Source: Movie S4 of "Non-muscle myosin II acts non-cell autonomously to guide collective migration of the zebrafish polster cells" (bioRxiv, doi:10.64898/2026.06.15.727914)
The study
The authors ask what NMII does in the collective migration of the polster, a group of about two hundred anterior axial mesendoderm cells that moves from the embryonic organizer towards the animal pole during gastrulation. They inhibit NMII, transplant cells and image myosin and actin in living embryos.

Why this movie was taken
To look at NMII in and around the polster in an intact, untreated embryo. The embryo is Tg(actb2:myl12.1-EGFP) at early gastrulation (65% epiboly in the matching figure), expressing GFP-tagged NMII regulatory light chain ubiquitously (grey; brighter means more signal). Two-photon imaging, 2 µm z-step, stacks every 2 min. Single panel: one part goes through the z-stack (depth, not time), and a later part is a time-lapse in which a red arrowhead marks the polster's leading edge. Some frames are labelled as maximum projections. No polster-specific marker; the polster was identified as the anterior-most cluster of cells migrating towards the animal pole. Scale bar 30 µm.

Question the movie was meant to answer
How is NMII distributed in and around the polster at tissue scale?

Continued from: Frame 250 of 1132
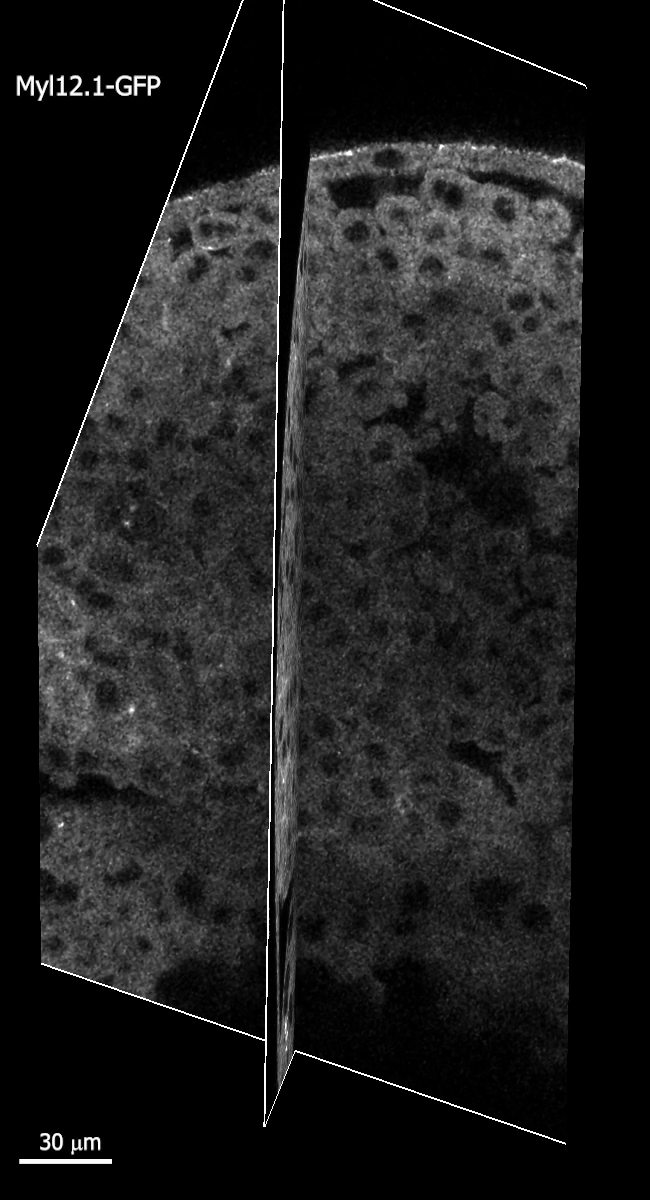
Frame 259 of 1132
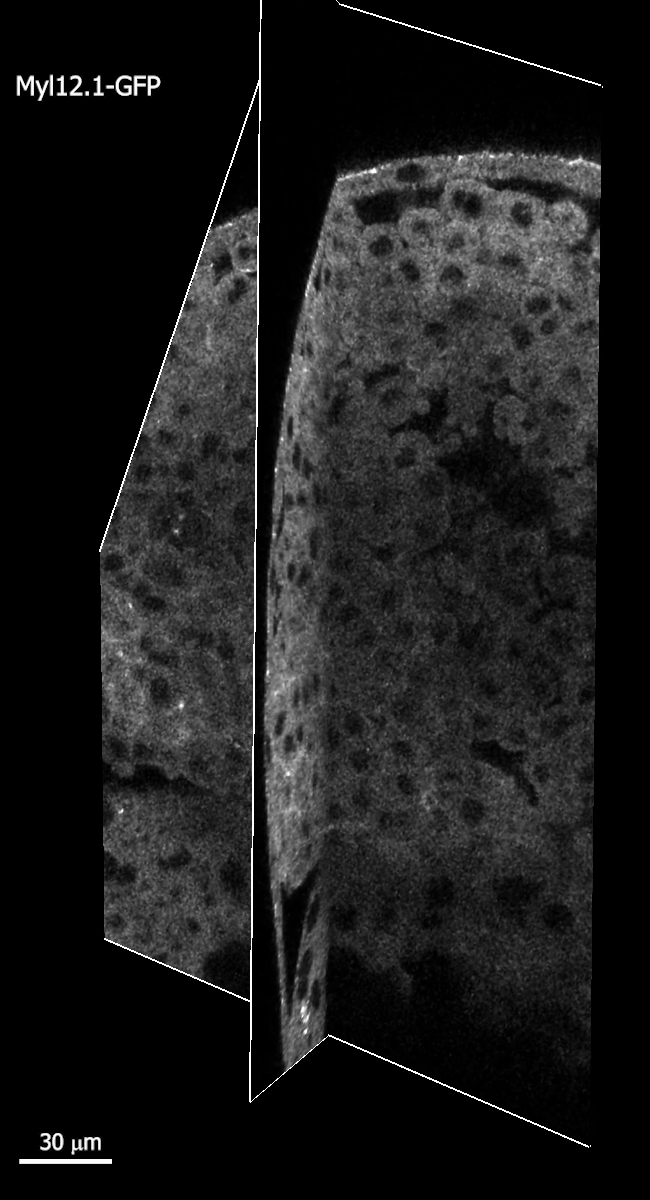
The embryo is unchanged; the view is rotating, and as the orthogonal section opens it shows how the tissue layers join. A thin EVL follows the curved surface over the deep cells and continues past the end of the deep-cell mass, roofing a wedge of interstitial fluid. The yolk syncytial layer probably forms the wedge's inner wall, and the two sheets converge beyond it, where several intense Myl12.1-GFP foci lie. This favours reading the saturated patch as actomyosin near the EVL–yolk cell attachment. In other zebrafish studies, actomyosin in the yolk syncytial layer next to the EVL margin helps pull the EVL vegetally, but no pulling can be seen here.

Deep cells near the wedge keep a few bright foci, which supports their marginal position. Signal falls steeply away from the EVL, so part of the myosin fading in deeper planes is probably optical. Nuclei look narrow because the section is foreshortened, and an ectoderm–polster boundary cannot yet be resolved.

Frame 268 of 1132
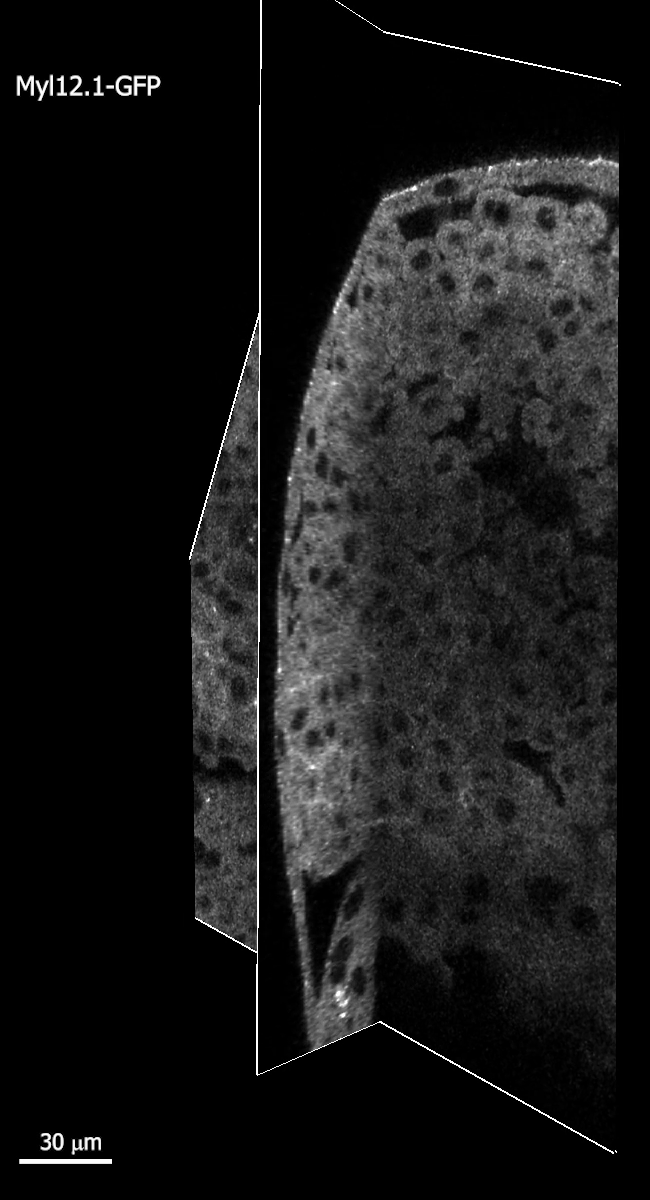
The embryo is unchanged, because only the viewing angle turns, but the opening section now shows how tissue and myosin are arranged in depth. The EVL is a thin roof, dotted with Myl12.1-GFP along its outer surface, over a deep-cell mass several cells thick. In places narrow dark slits separate the two, probably interstitial fluid.

The deep-cell mass ends at the fluid wedge in a blunt, rounded edge. Just animalward of this edge, cells carry short myosin segments and a faint contact network through part of the tissue thickness, whereas many cells farther toward the animal pole look more diffuse. The marginal enrichment is therefore not confined to cells directly beneath the EVL, and could include internalised mesendoderm, though no cleft yet separates ectoderm from polster.

The intense foci lie on the yolk-cell side of the junction between the two sheets, favouring actomyosin in the yolk syncytial layer over EVL junctions, although foreshortening still limits this reading.

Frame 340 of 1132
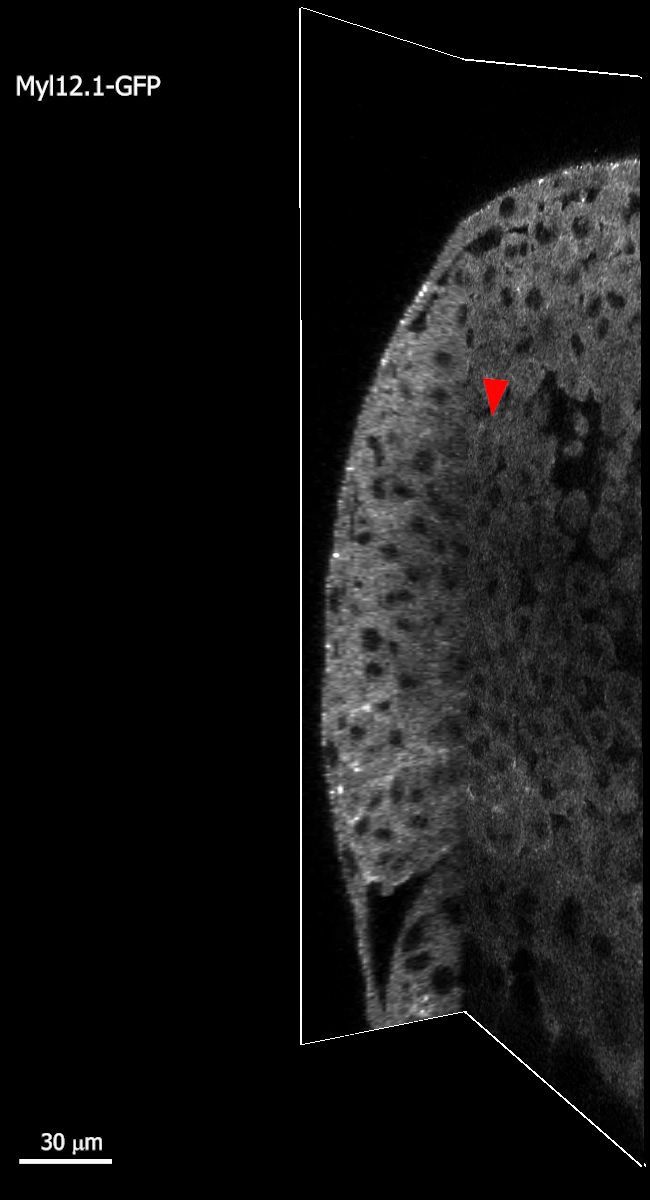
The embryo is now probably moving through time: once the rotation ends, deep-cell nuclei rearrange, and an arrowhead identifies the polster's leading edge. The marker shifts a few micrometres animalward, consistent with slow advance. The dark gap just ahead closes, as if cells filled it, while the larger fluid space beside the front narrows and rounded cells appear within it; movement through the section could contribute.

Cells just behind the front show mostly diffuse Myl12.1-GFP, with no bright cable or band at the leading edge. The strongest deep-cell contacts and short myosin segments instead lie roughly 90–120 µm behind, near the blastoderm margin, where they brighten and rearrange. My suggestion that this marginal enrichment might identify the polster therefore weakens, although depth-related dimming could hide weak cortical signal at the front.

The intense foci by the yolk cell fade or leave the section, perhaps carried vegetally by epiboly. The small marginal cleft also disappears.

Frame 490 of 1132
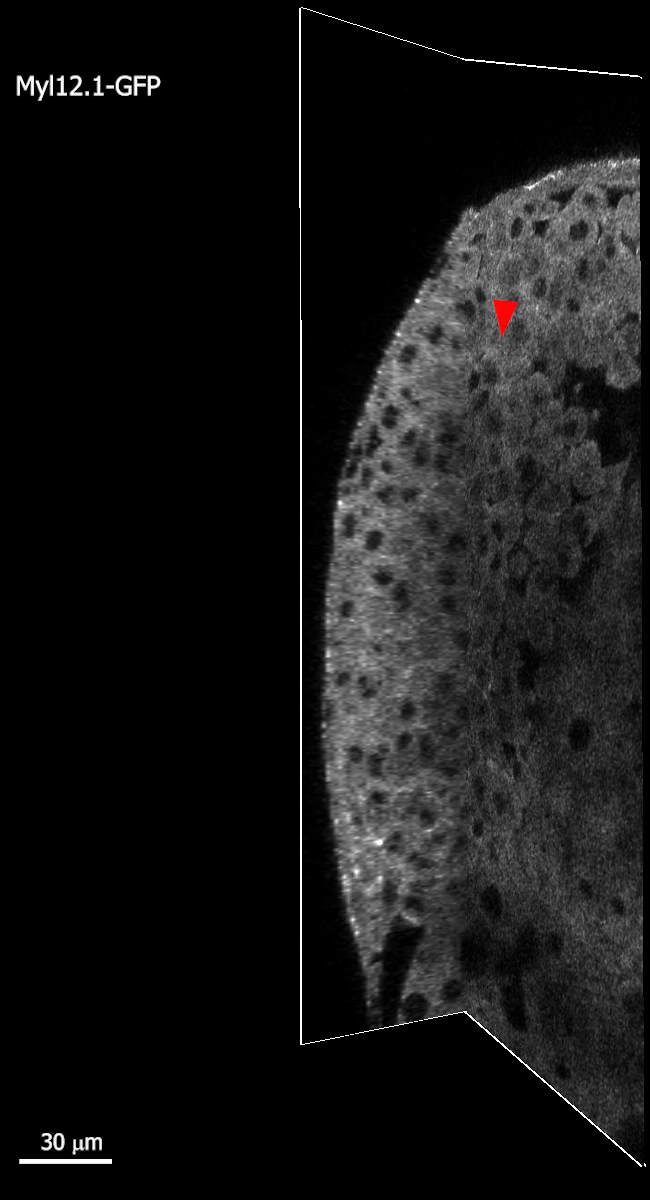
The polster keeps advancing toward the animal pole beneath the ectoderm. Over these eleven stacks the marked front gains about 26 µm, and the cells behind it travel the same way at about 2 µm per stack while the ectoderm ahead barely moves. The marker glides smoothly between stacks, so its even pace is drawn, but the cell movement supports its direction and distance. No bright band of Myl12.1-GFP forms at that front: its brightest contacts stand out from their own cytoplasm no more than those of the ectoderm, and lobed cells facing the fluid space show only faint cortices. Weak or deep cortical myosin could still be missed.

The marginal myosin-rich foci fluctuate and rearrange but move the other way, with the rounded end of the deep-cell mass. The distance from front to foci therefore grows to about 165 µm. This separates the enrichment from the polster's leading cells and ties it to the margin, where epiboly carries tissue vegetally and internalisation probably continues.

The fluid space beside the front first opens, from roughly 400 to 1,000 µm² in this section, then shrinks to about its starting size. Its earlier narrowing was therefore not a lasting closure, and small gaps ahead of the front also reopen before they disappear. Behind the front, smooth cytoplasm, probably the yolk syncytial layer, replaces many deep cells in section, leaving a narrow strip with faint aligned contacts. This may reflect axial narrowing, or movement through the section.

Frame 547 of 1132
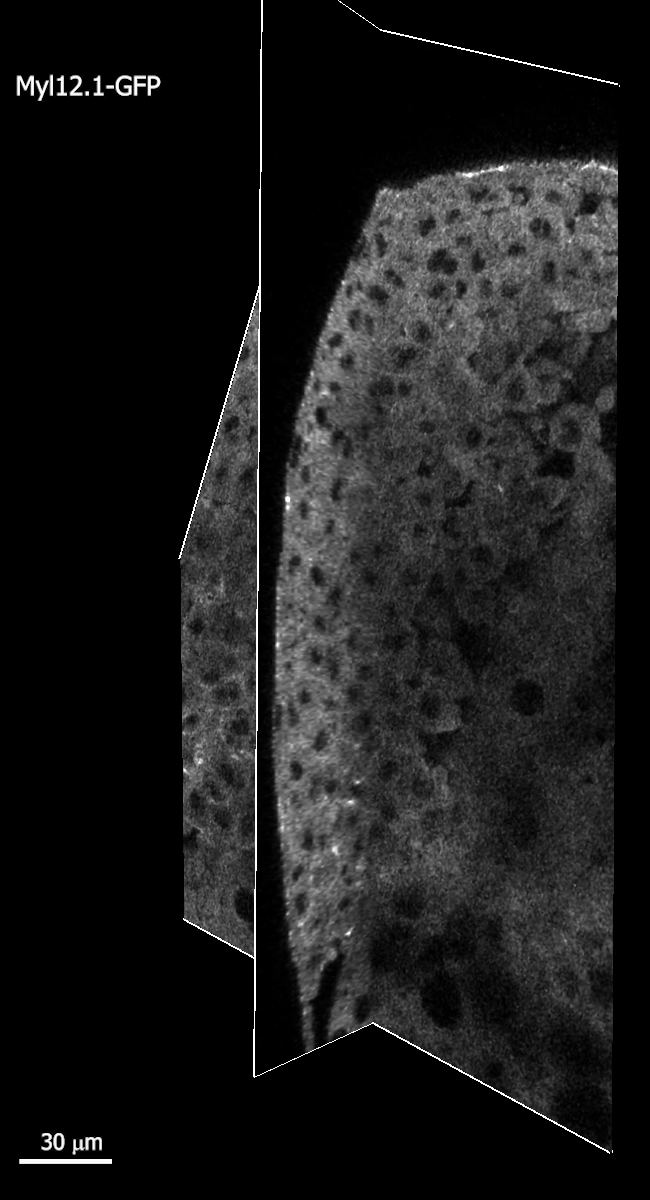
The polster edges a few micrometres farther animalward, still without a myosin band at its front, before the movie probably stops on one time point and only the viewpoint turns. Before that, rounded cells fill much of the fluid space beside and behind the front. They are loosely packed, with faint Myl12.1-GFP on their free cortices, so cells probably move into the gap, though drift through the section could contribute.

Near the margin, myosin foci are short-lived and rearrange: one bright arc deep in the tissue disappears, and by the last time point the foci line the inner side of the deep-cell mass, toward the yolk cell. This suggests local, pulsatile contractility, perhaps in internalising cells, rather than a stable cable.

The newly opening third section, narrow and foreshortened, shows brighter contacts and foci in its marginal part and mostly diffuse signal animalward. The marginal enrichment therefore extends beyond the earlier sections, but the polster cannot be delimited there.

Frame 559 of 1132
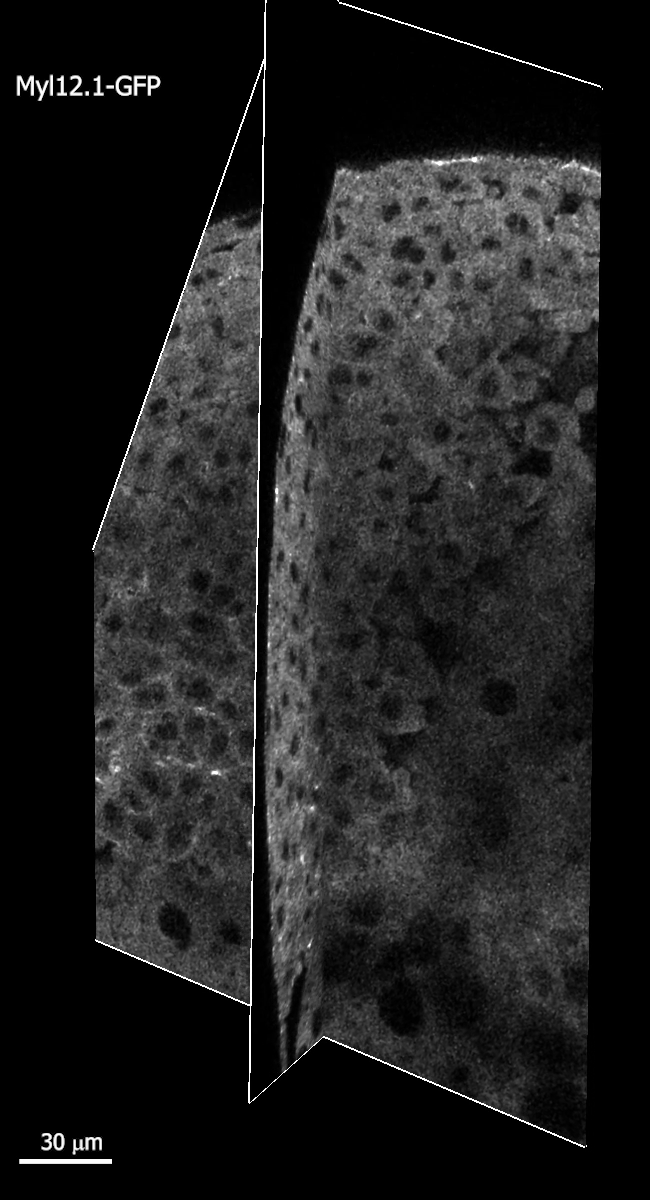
The embryo does not change here; only the viewpoint turns, and the section beyond the orthogonal cut opens enough to show how myosin is arranged across the margin. What I called a third section may simply be the hidden half of the same optical plane, which would fit the myosin-rich flank seen in the z-stack.

In this flank, deep cells within roughly 60 µm of the yolk-facing edge carry Myl12.1-GFP around much of their cortex. A broken row of bright contacts runs across several cells, roughly parallel to the margin and about 30 µm from that edge. This could reflect junctional tension coordinated between neighbours, perhaps in internalising mesendoderm, but gaps in the row and a single time point cannot establish a continuous cable. Vegetally, smooth cytoplasm with a large dark inclusion or nucleus is probably the yolk syncytial layer.

Animalward, signal is mostly diffuse up to a thin EVL, partly separated by a narrow cleft. The enrichment therefore looks marginal, although polster boundaries remain unclear.

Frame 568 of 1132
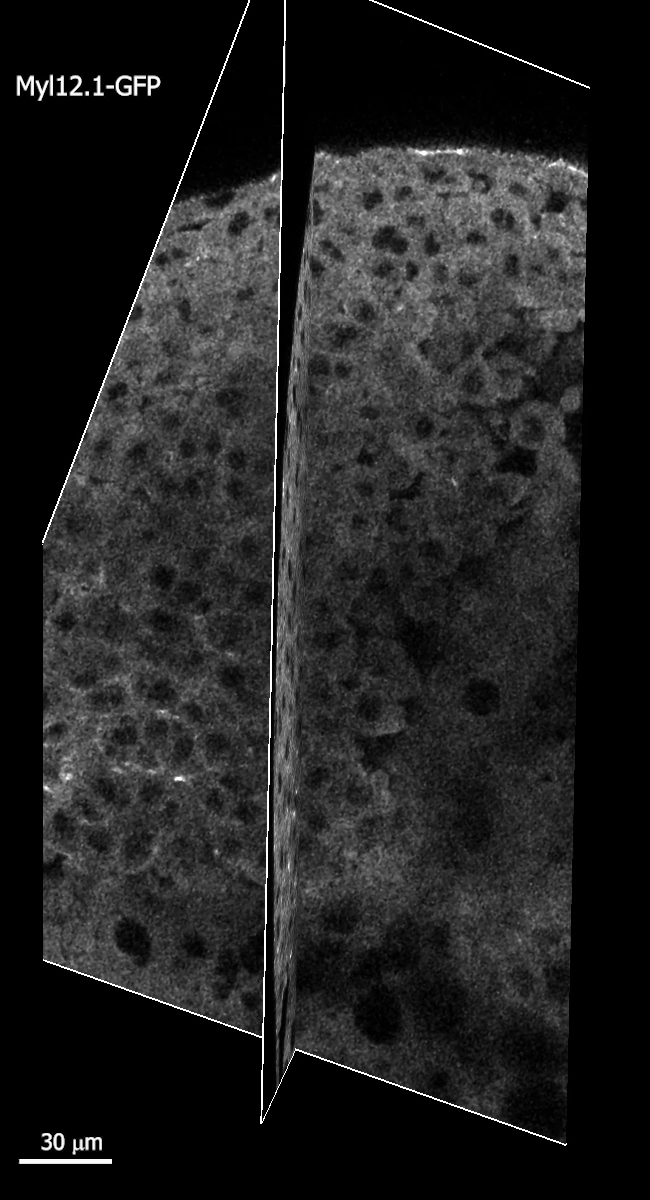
The embryo still does not change: nuclei, clefts and myosin foci keep their positions relative to one another while the viewpoint turns. The orthogonal section is now nearly edge-on, uncovering more of the myosin-rich flank. Its EVL outline and inclusion-filled vegetal cytoplasm line up with those across the cut, which supports reading the two sides as halves of one optical plane and the cytoplasm as yolk syncytial layer.

The bright contacts fade before reaching the cut. Nearer to it, and on its far side, deep cells at a similar distance from the animal pole carry only faint Myl12.1-GFP around their cortices. The row is therefore a local patch of cortical myosin on one flank, and in this plane it does not form a continuous cable parallel to the margin. It could reflect junctional contractility during internalisation or cell rearrangement, but one time point cannot tell. Animalward cells remain mostly diffuse apart from scattered puncta, and the polster boundary is still unresolved.

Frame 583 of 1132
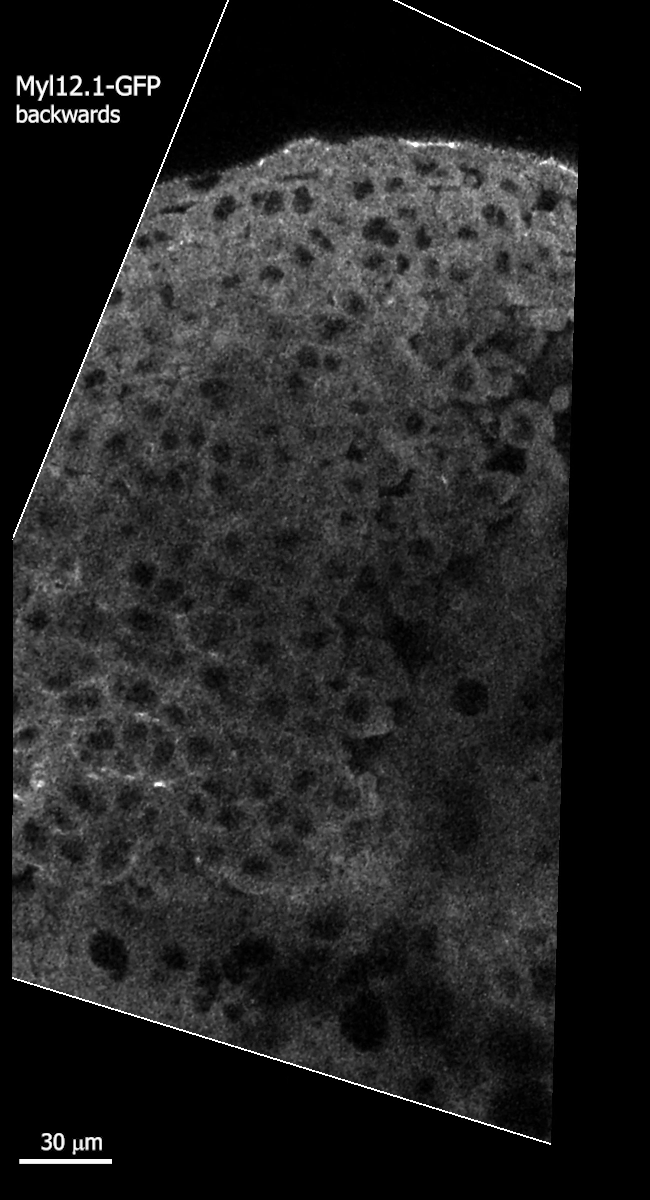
The embryo still does not change. With the orthogonal section gone, the two sides join without a break, so EVL, deep cells and inclusion-filled yolk syncytial cytoplasm run across one optical plane, as suspected.

The whole plane shows that cortical myosin is graded across the deep cells and not arranged as a cable. The brightest contacts form a broken row about 50 µm long on one flank, roughly 35 µm from the yolk-facing edge, then give way to faint cell outlines. A weaker Myl12.1-GFP line follows the rounded marginal edge of the deep-cell mass for about 30 µm, possibly the cortices of the cells bordering the yolk cell. Animalward, signal is mostly diffuse up to the EVL, whose outer surface keeps a sharp myosin line. No continuous myosin-rich boundary outlines a polster here.

The new "backwards" label probably means that time will now run in reverse, so forward polster migration should appear as retreat toward the margin.

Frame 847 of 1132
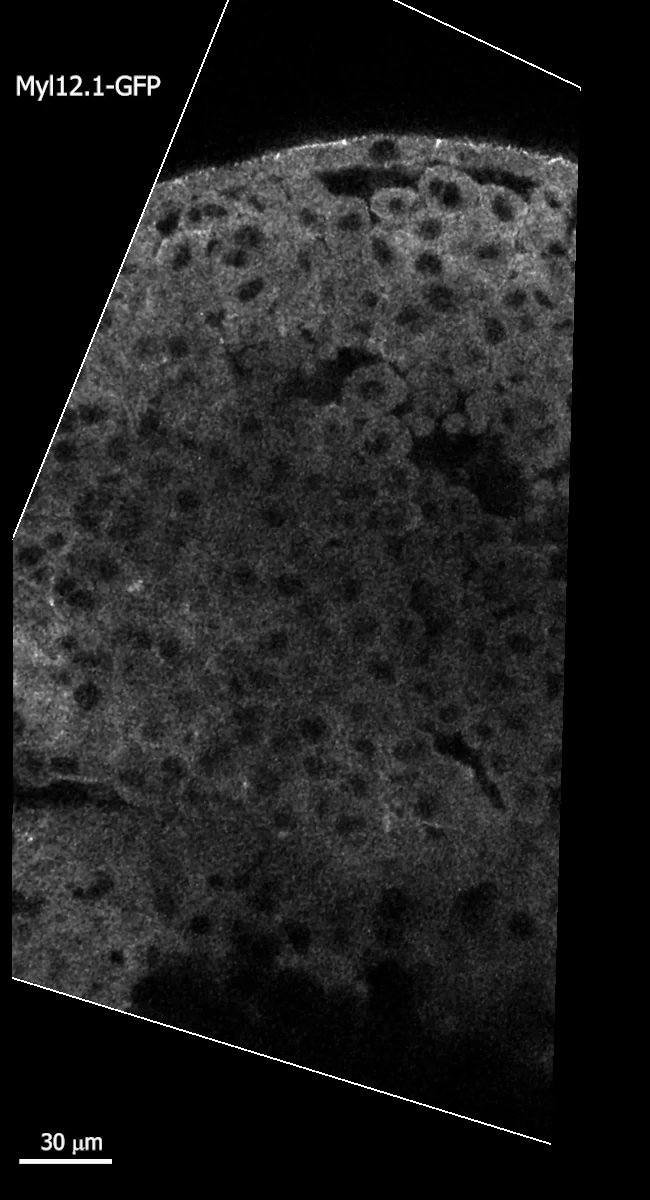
The authors' outline, drawn at the earliest time point, finally delimits the polster: a group about 70 µm wide and 100 µm long, open at the rear, where it probably continues into more posterior axial mesendoderm. Reversing time makes this group retreat toward the margin. Read forward, its cells move animalward together at about 2 µm per stack, the ectoderm ahead stays nearly still, and the lateral margin moves vegetally by about 1.6 µm per stack, some 30 µm in all, as in epiboly. On the myosin-rich flank, the outline follows the line where movement changes direction, so the polster slides past its lateral neighbours there.

Inside the outline, Myl12.1-GFP is mostly diffuse and dim. No myosin band follows its front or sides, even where rounded cells border fluid or along this shear line. The myosin-rich cells lie outside it, lateral to its rear and near the margin, so my suggestion that this flank might include polster was wrong. Greater depth could still dim polster signal.

In reverse, the flank's contact network breaks down to scattered foci in this plane. A dense network already lay in shallower planes of the same flank at the start, however, so its appearance here need not be new recruitment; cells carrying it may have moved into the section.

The outline then disappears, and time resumes forward by one stack.

